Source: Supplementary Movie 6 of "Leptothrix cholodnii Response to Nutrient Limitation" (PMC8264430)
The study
The authors culture Leptothrix cholodnii SP-6, a bacterium that grows as chains of cells wrapped in a self-secreted sheath, in media each lacking one nutrient, and film single filaments to see how each nutrient affects growth and filament form.

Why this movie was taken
It is the nitrogen-depletion case in the series. Cells grown for 2 days in complete synthetic medium (MSVP) were loaded into a microfluidic device and supplied with MSVP-N, the same medium made without ammonium sulfate, at 25 °C. The single panel shows one square chamber, 100 µm × 100 µm and about 1.3 µm high, so cells grow in one plane and are kept from growing over one another. It is a greyscale transmitted-light image with no fluorescent marker. The printed clock runs from 00:00 to 27:25, read as hours:minutes (330 frames, so about 5 min apart). The scale bar is unlabelled; against the chamber width it is about 10 µm.

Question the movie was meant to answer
How do SP-6 cells and filaments grow, and how are the cells arranged, over time without a supplied nitrogen source?

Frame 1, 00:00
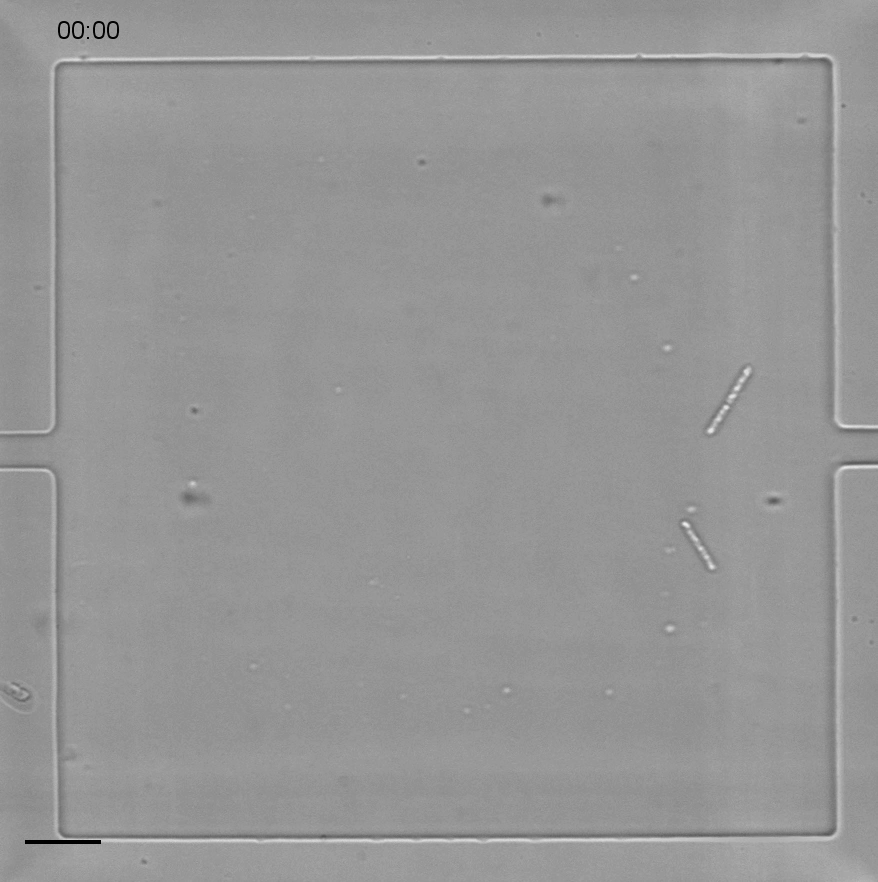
*Leptothrix cholodnii* grows as a chain: rod-shaped cells elongate, divide across their long axis and stay end to end, while they secrete fibrils that assemble into a surrounding sheath. Because cells throughout the chain can divide, a well-fed filament normally lengthens along its whole length. The shallow chamber holds that growth in one plane.

MSVP-N tests how long this can continue without supplied ammonium. Protein, nucleic acid and peptidoglycan synthesis all need nitrogen, whereas the medium still provides carbon and other nutrients. The cells must therefore draw on internal nitrogen, recycled protein or traces in the medium. Cell growth, division and sheath production need not fail together, so cell spacing within the chain matters as much as filament length.

At the start, two short, straight filaments, roughly 10 and 7 µm long, lie near one channel opening with almost the whole chamber free, so space does not limit growth. Their cells form continuous chains without wide gaps. Highly refractile spots along both are probably storage inclusions such as polyhydroxybutyrate or polyphosphate, known from *Leptothrix*, though closely spaced cell ends may add to the beading. A sheath is not resolved, which does not exclude a thin one. One frame cannot yet show growth or starvation.

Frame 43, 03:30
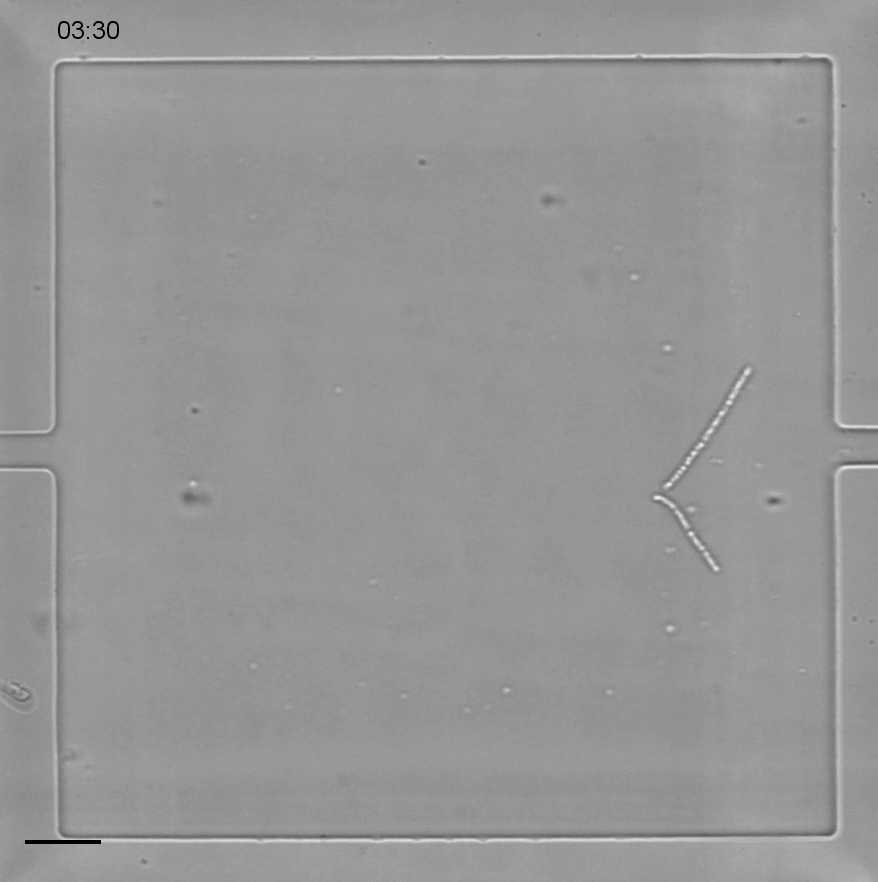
Both filaments keep growing without supplied ammonium, so nitrogen has not yet stopped them. The longer one goes from about 10 to 18–19 µm, nearly a doubling in 3.5 h, and the shorter from about 7 to 12–13 µm. Lengthening is slowest in the first hour, perhaps recovery from loading, and shows no later stall. The cells are probably spending internal nitrogen, recycled protein or medium traces; these frames cannot say which.

Each filament's outer end stays almost fixed while the opposite end advances, but this is not tip growth. A narrow break near the middle of each chain serves as a landmark. In the longer filament, cells on its anchored side lengthen from about 5 to 11 µm and those on its free side from about 4.5 to 8 µm; the shorter filament behaves alike. Cells all along the chain therefore elongate, and being held at one end, perhaps by sheath fibrils, makes the other end move. New narrow breaks appear between older ones, probably sites of cell division.

As the free ends approach, the shorter filament bends, perhaps through contact or surface adhesion. No wide gap opens. Refractile spots continue along the added length, so growth has not simply diluted them.

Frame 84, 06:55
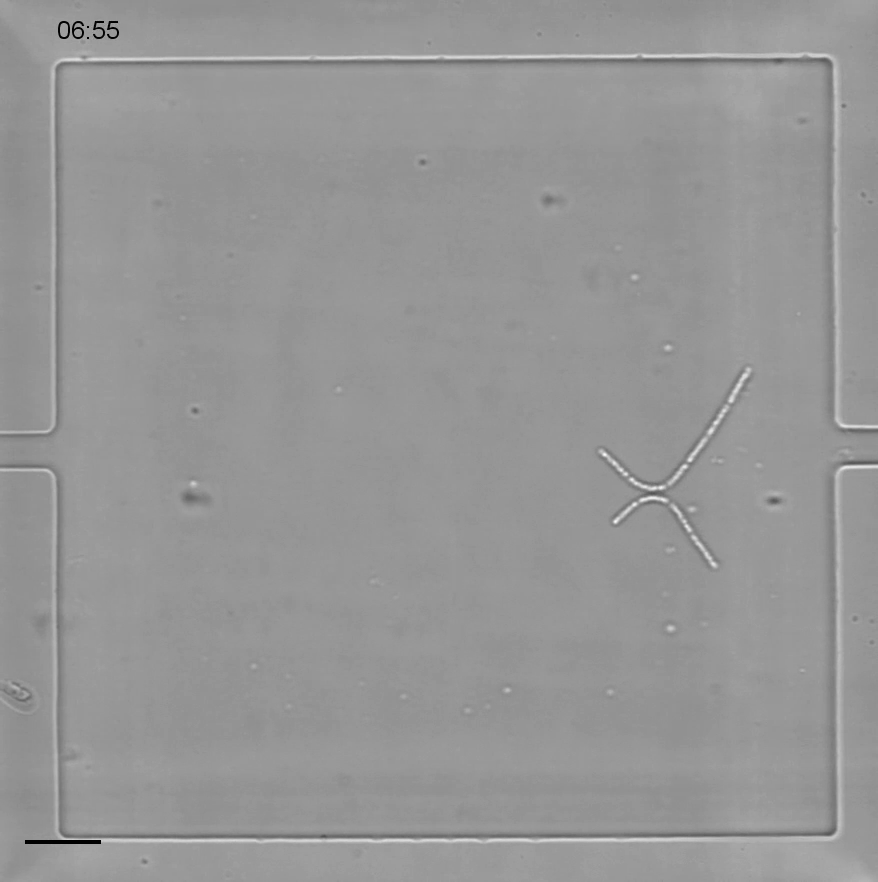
Both filaments are still growing after nearly 7 h without supplied ammonium, but relative growth has probably begun to slow. The longer chain goes from about 18–19 to 28–29 µm and the shorter from about 12–13 to 18–19 µm, roughly a 1.5-fold gain against 1.7–1.9-fold before. The longer one adds a fairly steady 2.9 µm/h, rather than speeding up as a chain with more dividing cells should. Dwindling internal nitrogen would explain this, though mechanical drag could contribute.

Contact best explains the bending: as the free ends met, the chains turned away from each other and diverged in near mirror image, because the shallow chamber blocks crossing. The bends stay in place while cells slide through them: in each filament a narrow break that lay on the anchored side passes the bend and continues into the free arm. Growth behind the bend thus helps push the free arm out.

Elongation is uneven along the chain. In both filaments the cells nearest the anchored end lengthen about 1.7-fold, and those nearest the free end about 1.3-fold, so growth weakens toward the advancing tip. Why is unknown. The breaks stay narrow, so the chains remain continuous.

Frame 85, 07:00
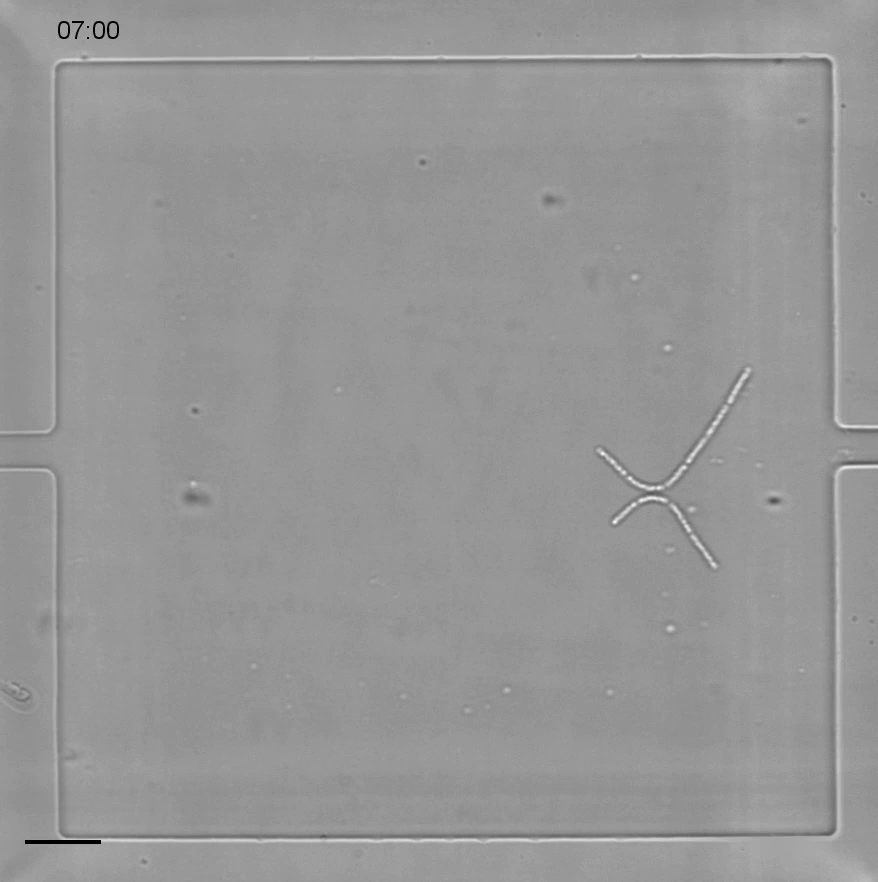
Over these five minutes the filaments do not visibly change in organisation, and no division, separation or sheath emptying can be identified. At the earlier pace of about 2.8 µm/h, the longer chain should add only about 0.2 µm. Its free end does seem to have moved forward by roughly that much while its outer end stayed put, but a shift this small is close to the measurement limit. It fits continued slow elongation and gives no sign that growth has abruptly stopped, though it cannot show whether nitrogen shortage is slowing the cells further.

Both chains keep their contact bends and the same narrow breaks in the beading, so neighbouring cells have not pulled apart. Small brightness differences among the refractile spots are no larger than focus flicker and should not be read as storage material being made or consumed.

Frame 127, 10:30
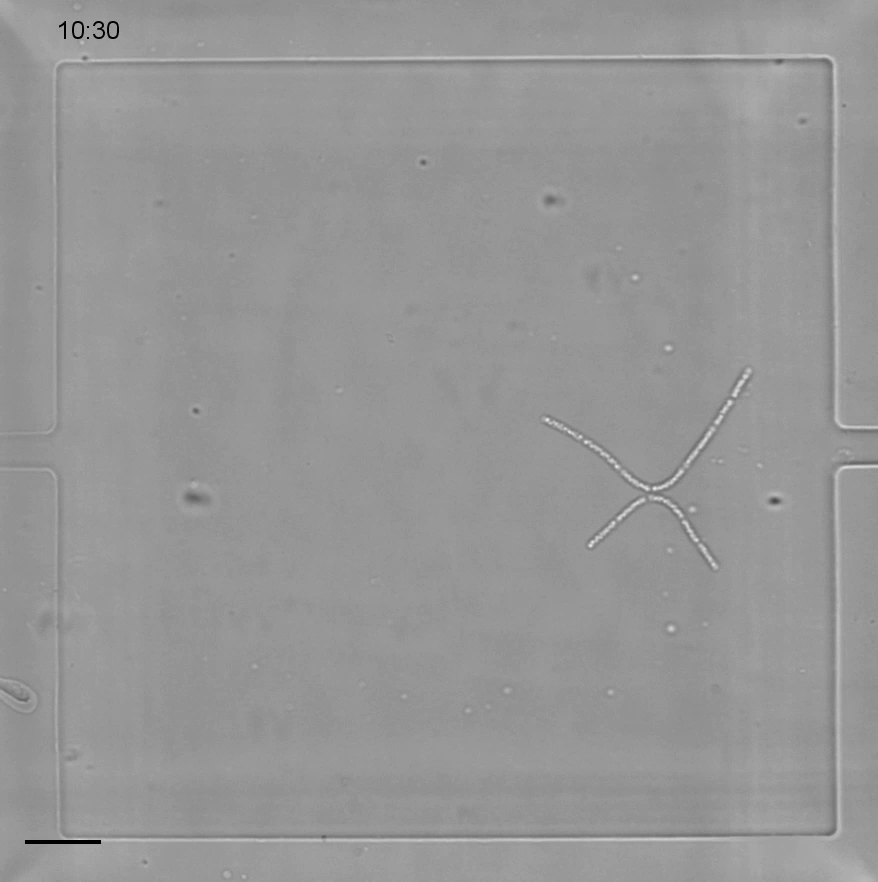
Growth continues past 10 h without supplied ammonium but is slowing, as expected if internal nitrogen is being divided among more cells; this movie does not measure that nitrogen. The longer chain goes from about 29 to 37 µm and the shorter from about 18.5 to 23 µm, only 1.2–1.3-fold against roughly 1.5-fold before. The longer chain extends steadily at about 2.3 µm/h, while the shorter one seems to weaken toward the end. Growth is therefore fading rather than stopping abruptly.

The outer ends and contact bends stay in place, so all the net advance appears in the free arms, but the growth does not arise there alone. In both filaments narrow breaks again travel through the bend into the free arm, carried by cells elongating behind it. The roughly 5 µm next to the anchor lengthens about 1.5–1.6-fold, whereas the cells nearest the free end gain only about 1.15-fold. Slowing is thus strongest toward the free end, for unknown reasons.

The chains have ample open space, so crowding is not the limit, although surface adhesion could add drag. Both remain continuous and refractile, without cell-free stretches; the finer beading at the end is probably a focus change.

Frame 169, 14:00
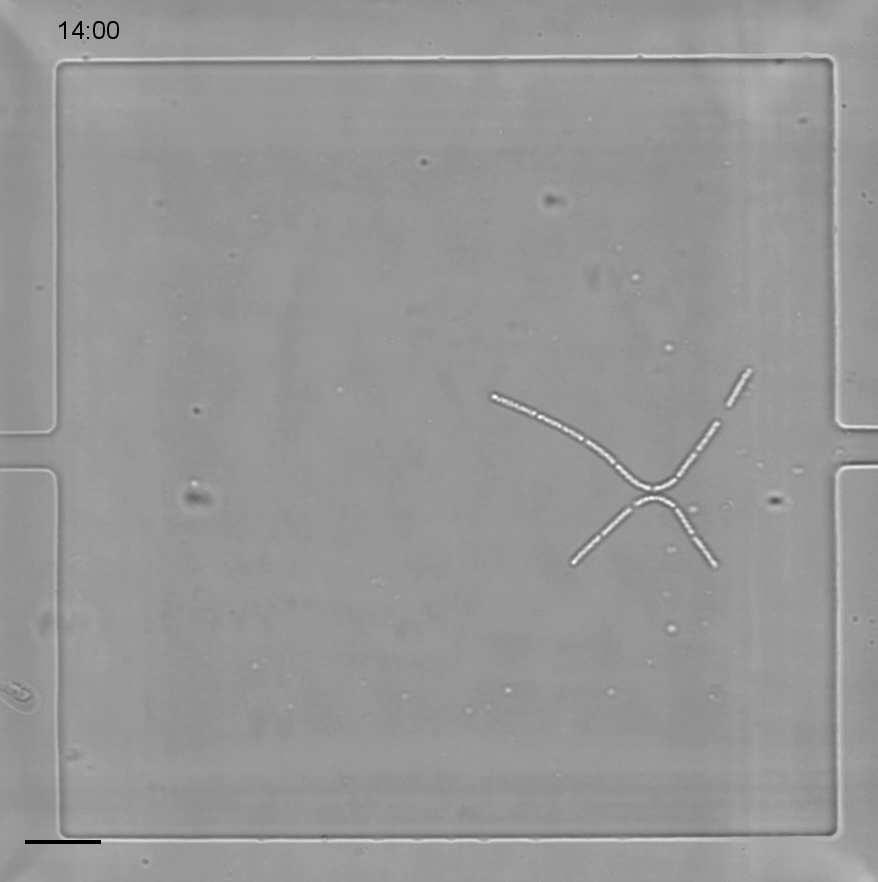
By about 14 h without supplied ammonium, the longer filament is breaking up as a cell chain: neighbouring cells separate at an existing narrow break while growth continues to fade. The gap opens gradually, reaching about 1.4 µm by 12:10 and 2.5 µm by 14:00, and no cell is seen disappearing from it, so separation explains it better than lysis. The short outer group keeps its outer end fixed and lengthens from about 4 to 5.5 µm, which would close the gap; it opens because the cells on its inner side withdraw faster toward the bend. Those cells and the free arm advance in step, so they slide through the bend as one chain.

The two groups stay in line, probably because a largely empty sheath, not resolved in so short a gap, bridges them. Continued sheath extension could be drawing cells apart as their elongation slows, but mechanical tension could too.

The longer filament now spans about 44 µm, but its cells fill only about 42; the shorter reaches about 26 µm. Both have therefore gained only about 1.1-fold in cell length, consistent with dwindling nitrogen. The shorter filament shows clearer breaks, including near its bend, but no comparable gap.

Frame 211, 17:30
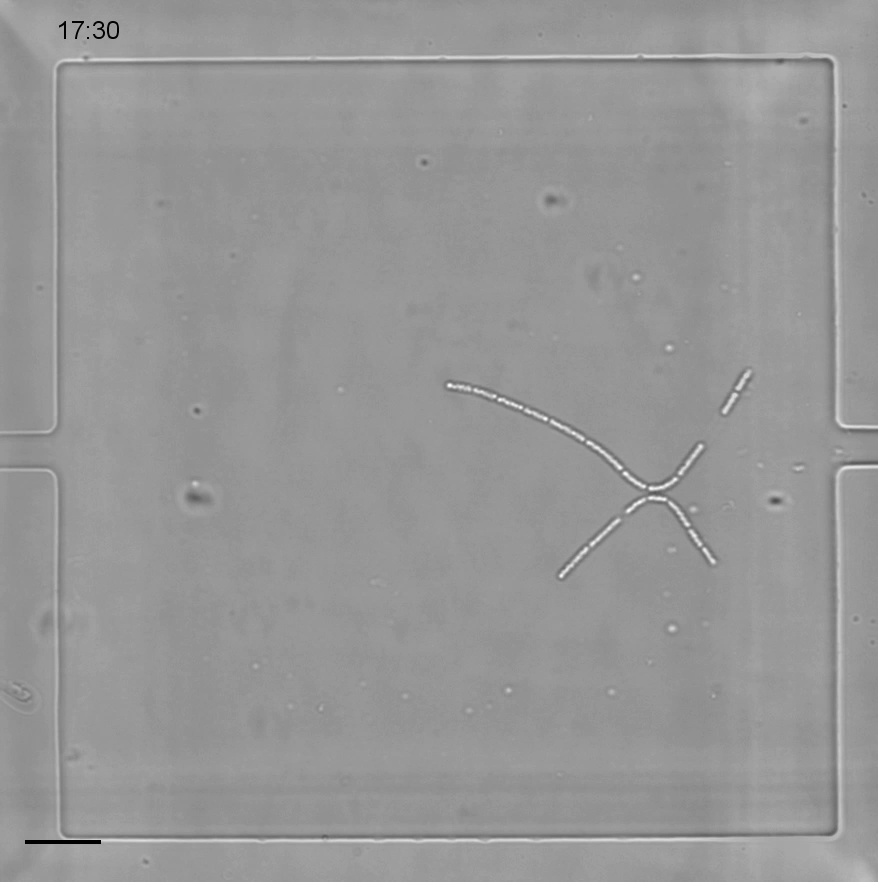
The separated cell groups keep moving apart while their growth fades further. In the longer filament the cell-free gap widens from about 2.5 to 5 µm. Its inner group gains only about 2 µm but slides through the bend as a unit, withdrawing about 3.5 µm from the gap while its free end advances nearly 6 µm. The end's advance therefore overstates growth. The sliding is jerky, and at some steps the whole inner group slips briefly backward. The outer group still elongates by about 1 µm, extending into the gap, and starts to part at a break of its own.

The empty gap is now bridged by two faint parallel lines about 1 µm apart, close to a cell's width. They are best read as the walls of a sheath left behind where cells used to be, so the cells are sliding inside a tube that remains.

Total cell length is now about 45 µm, less than a 1.1-fold gain, probably reflecting scarce nitrogen. Growth across a cell-free gap cannot directly push the inner cells, so sheath extension or active sliding may be moving them.

The shorter filament reaches about 28 µm. Its break near the bend travels nearly 2 µm down the free arm, widening only to about 1.2 µm. No cell loss is visible.

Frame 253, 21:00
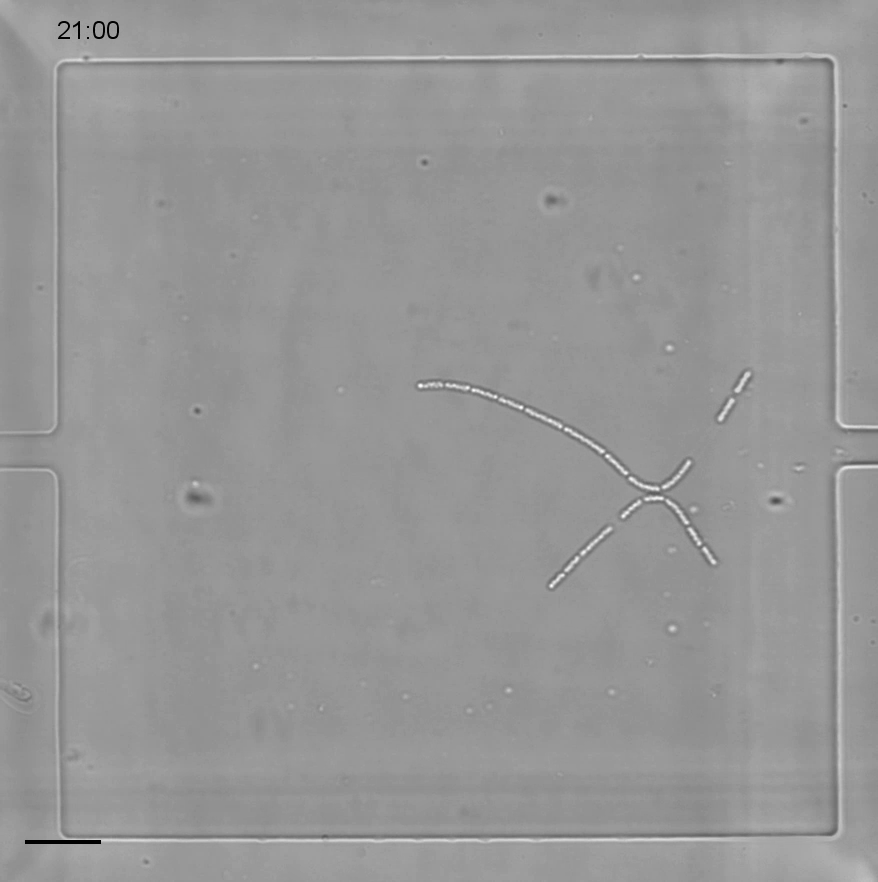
Growth has almost faded, and cell separation now accounts for much of each filament's extension. The longer filament's inner group gains only about 1 µm, yet its free end advances nearly 4 µm as the group slides through the bend and withdraws about 2.5 µm from the gap. The group shuttles: about a quarter of its five-minute steps go backward, and the cells at the bend and in the free arm go back and forth together. The shorter filament's steps do not match, so a shared pulse of flow is an unlikely driver; active movement, or sticking and release inside the sheath, remain possible. The gap widens from about 5 to 6.4 µm although the outer group extends into it by about 1 µm, partly because its own internal break opens to about 1 µm. The faint pair of lines still bridges the gap, as an emptied sheath would.

The shorter filament now separates too: its break widens from about 1.2 to 1.8 µm. The cells beyond it move outward nearly 2 µm but stay close to 11 µm long, so they are carried rather than elongating appreciably. A sheath that still extends as nitrogen-limited cell growth slows could carry them, though mechanical tension remains possible. No cell is seen lysing.

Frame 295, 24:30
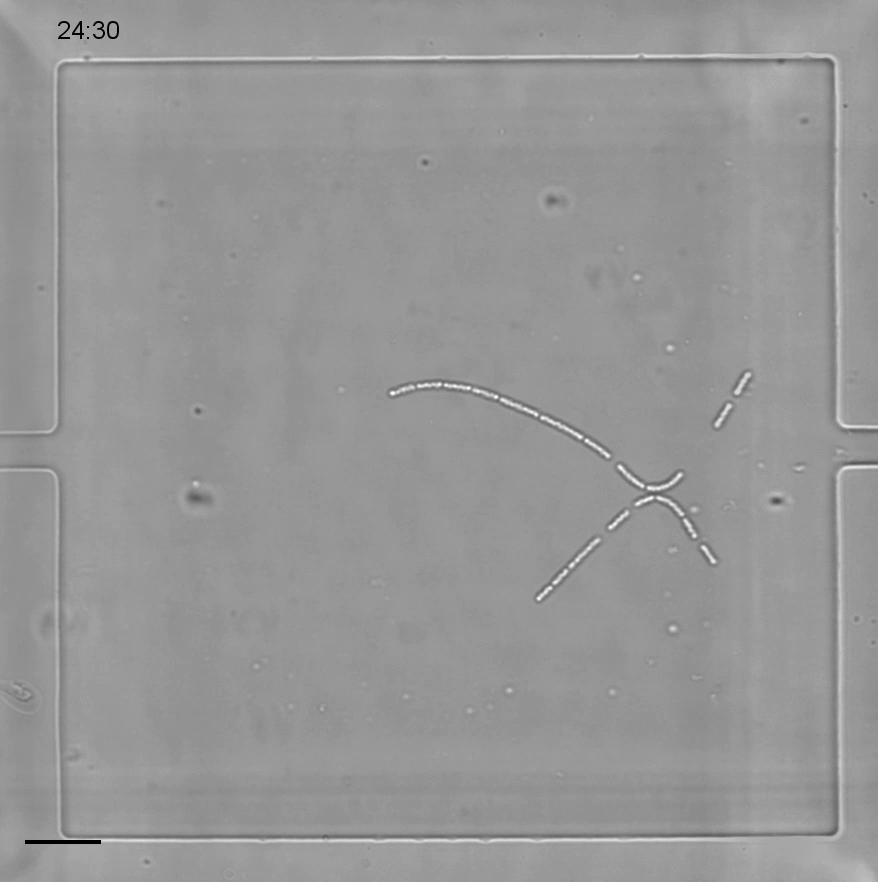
Each filament is now breaking into several short cell groups, and separation rather than growth accounts for nearly all its extension. In the longer filament, the break beside the bend widens to about 1.6 µm. Cells within the bend slide about 2 µm with almost no lengthening, while the free arm's cells move farther and its end advances nearly 4 µm, with only about 0.5 µm of that from elongation. The first gap is about 7.4 µm at the end of this period, but it has swung between about 6.4 and 8 µm as the bend group shuttles. As the new break opens, the bend group and free arm no longer move so closely in step, so direct cell-to-cell contact was probably what kept them together.

In the shorter filament, two further breaks open to about 1.2–1.4 µm, one on each side of its bend. The older gap stays near 1.8 µm and moves outward with its flanking cells; the group beyond it advances about 2.3 µm but remains 11 µm long. Something carries these cells across a gap, perhaps a sheath that still extends; secretion is not measured here. The faint lines that bridge the longer filament's first gap show that emptied sheath persists. The cells stay refractile, and no lysis is visible.

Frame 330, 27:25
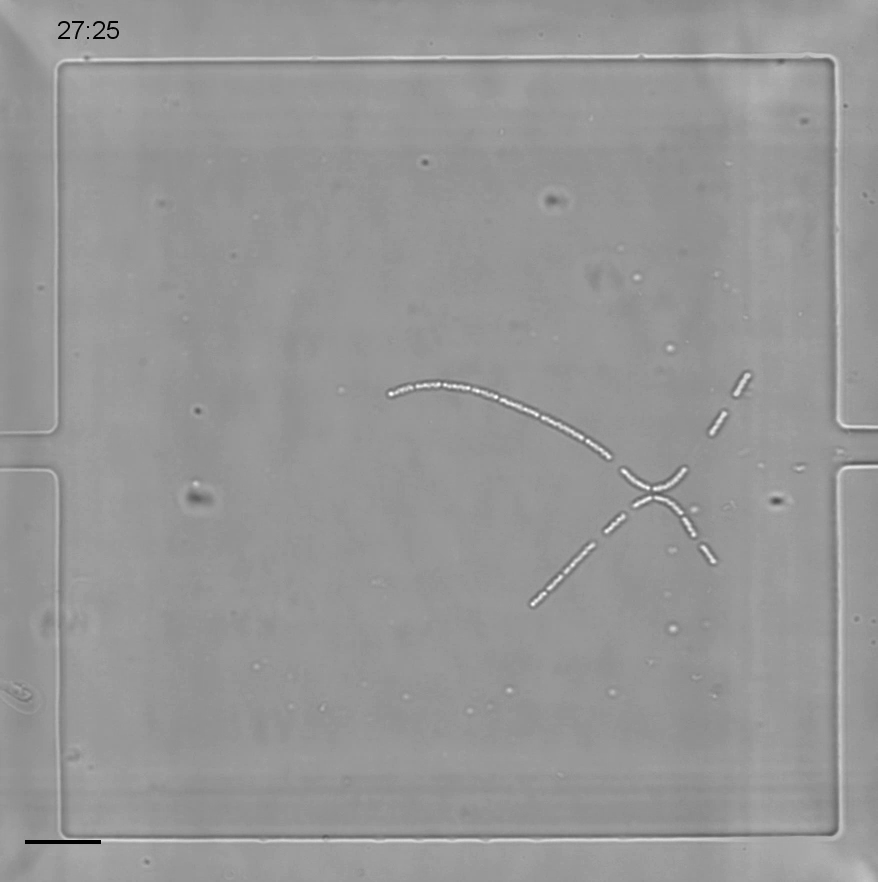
Elongation has effectively stopped, and the cells are now mainly repositioning along each filament. In the longer one, the free end advances only about 0.3 µm, and the far outer cell stays put. Yet the first gap shrinks from about 7.4 to 5.4 µm: the bend group slides back nearly 1 µm into it, and the cell opposite moves inward about 1.2 µm, more than half of that within the first half hour. The breaks behind them widen to about 2.0 and 2.5 µm, so this is redistribution, not regrowth.

Separation is therefore not one-way. The shorter filament shows this too: near 26:00 the cells around its bend lurch about 1.4 µm toward the free end, then return within about a quarter of an hour. Such reversals fit cells sliding inside a partly empty sheath, whose two faint walls still bridge the longer filament's first gap; the driving force is unknown. Groups parted by a gap now move only loosely together.

The shorter filament still spreads slightly: its 11 µm end group is carried about 1 µm outward without lengthening. Overall, both chains made roughly two doublings of cell length before growth faded, probably on stored or trace nitrogen. The cells remain intact and refractile, suggesting arrest rather than lysis, though viability is untested.

